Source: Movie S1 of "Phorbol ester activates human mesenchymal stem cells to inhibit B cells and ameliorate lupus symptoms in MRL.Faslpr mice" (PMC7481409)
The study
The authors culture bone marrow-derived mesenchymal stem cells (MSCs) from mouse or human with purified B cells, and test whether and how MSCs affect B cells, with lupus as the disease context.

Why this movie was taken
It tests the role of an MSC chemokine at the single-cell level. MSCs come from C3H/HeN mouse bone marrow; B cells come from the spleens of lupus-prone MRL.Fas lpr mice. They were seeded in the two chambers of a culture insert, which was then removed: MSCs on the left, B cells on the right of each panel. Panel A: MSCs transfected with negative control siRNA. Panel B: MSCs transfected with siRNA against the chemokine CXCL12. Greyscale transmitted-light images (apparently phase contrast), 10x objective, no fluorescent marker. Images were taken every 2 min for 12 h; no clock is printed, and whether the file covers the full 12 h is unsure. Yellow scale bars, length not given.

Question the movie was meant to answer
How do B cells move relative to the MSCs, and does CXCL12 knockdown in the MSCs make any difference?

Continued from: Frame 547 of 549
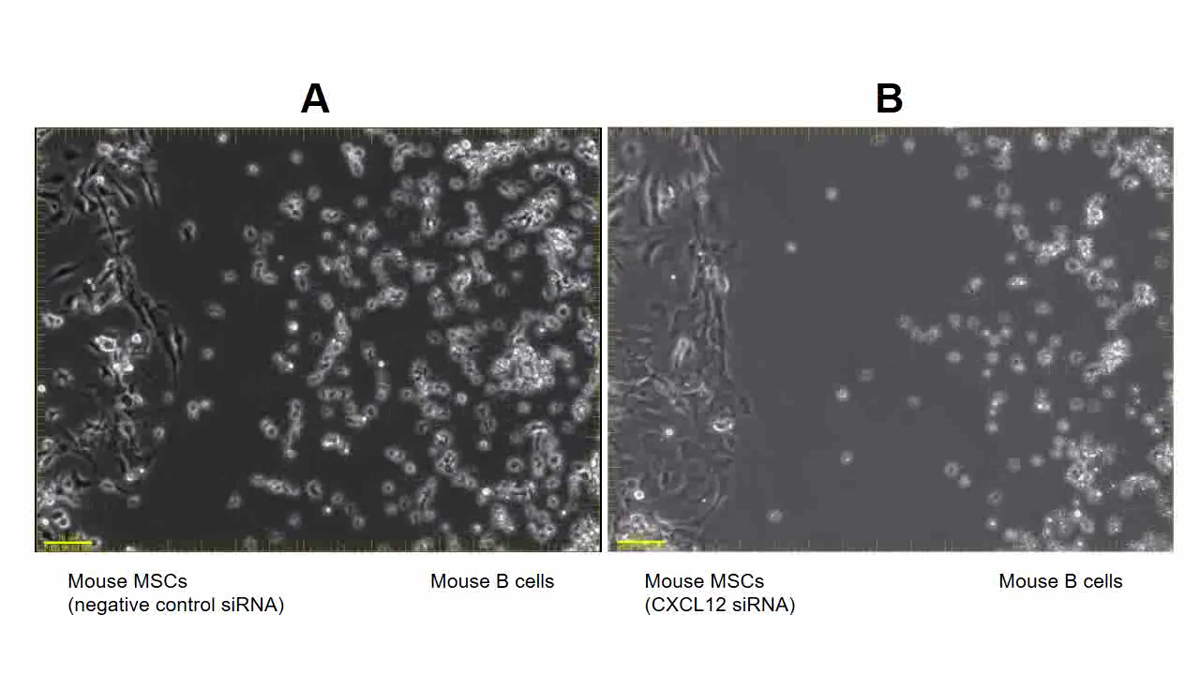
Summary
MSCs are expected to attract B cells by secreting CXCL12, which B cells sense through CXCR4, polarising actin and crawling up the gradient. A small stamped clock runs from about 2 min to 6 h, with 4 min between images in both panels, so frames 235, 349 and 469 fall near 2.6, 3.8 and 5.1 h. The first control image is out of sequence: it follows the last one. After it, both gaps start nearly empty, but control B cells are denser (roughly 110 against 70 in view) and start about 0.1 mm closer to the MSCs.

Control B cells then disperse as singles and short chains. One reaches the stroma at about 2.4 h (near frame 215), and more settle at the upper front and along a stromal process from about frame 318; some later disappear among the MSCs. Beside CXCL12-silenced MSCs, isolated B cells cross much of the gap, in runs of up to about 100 µm, but stall, turn along the front or turn back, and no arrival was seen. In both cultures clumps repeatedly form and loosen, while MSC fronts barely advance apart from an isolated spindle-shaped cell on the control side. B-cell crawling, not stromal migration, therefore fills the gap.

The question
Partly answered. B cells move toward MSCs in both cultures, individually and with pauses and reversals. Beside control MSCs more B cells enter the gap, the bulk of the population moves further, and contacts with the stroma are seen; compare both panels at frames 235, 349, 469 and 547. This fits CXCL12-dependent attraction. But much of the difference follows from the starting state: by cell detections, the leading tenth of each population gains a similar distance, about 160 µm, although by area covered by cells the control gains more. Knockdown therefore reduces approach at most. Other MSC chemokines could remain: in a similar assay, T cells still migrated toward CXCL12-silenced MSCs but not toward CCL2-silenced ones (PMC5259742).

The movie cannot isolate CXCL12. Starting density and distance differ, knockdown is not shown, each condition has one field, no MSC-free control is included, and crowding limits tracking.

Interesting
1. Some control B cells reach the MSCs and stay, one round cell holding at the lower front for over an hour, while others hover just short of it even at frame 547. Arrivals could be held by adhesion, and the rest could be desensitised or lack a steep gradient. Confidence is moderate for the arrivals and low for the cause. Test with labelled B cells, CXCR4 imaging and the CXCR4 blocker AMD3100.

2. B-cell clumps form and dissolve repeatedly in both cultures. This probably reflects reversible adhesion, perhaps through LFA-1 and ICAM-1, and could limit how many cells are free to migrate. Confidence is high for the cycling and low for the molecules. Test with blocking antibodies and matched densities, without MSCs too.

3. Neighbouring B cells differ sharply: some run, others stay fixed for hours, and one leader beside silenced MSCs stops, turns bright for about a quarter of an hour and then looks ordinary again without moving. Subset, CXCR4 level or viability could differ. Confidence is high for the variation and low for its cause. Test by tracking cells with subset and CXCR4 labels plus a death dye.

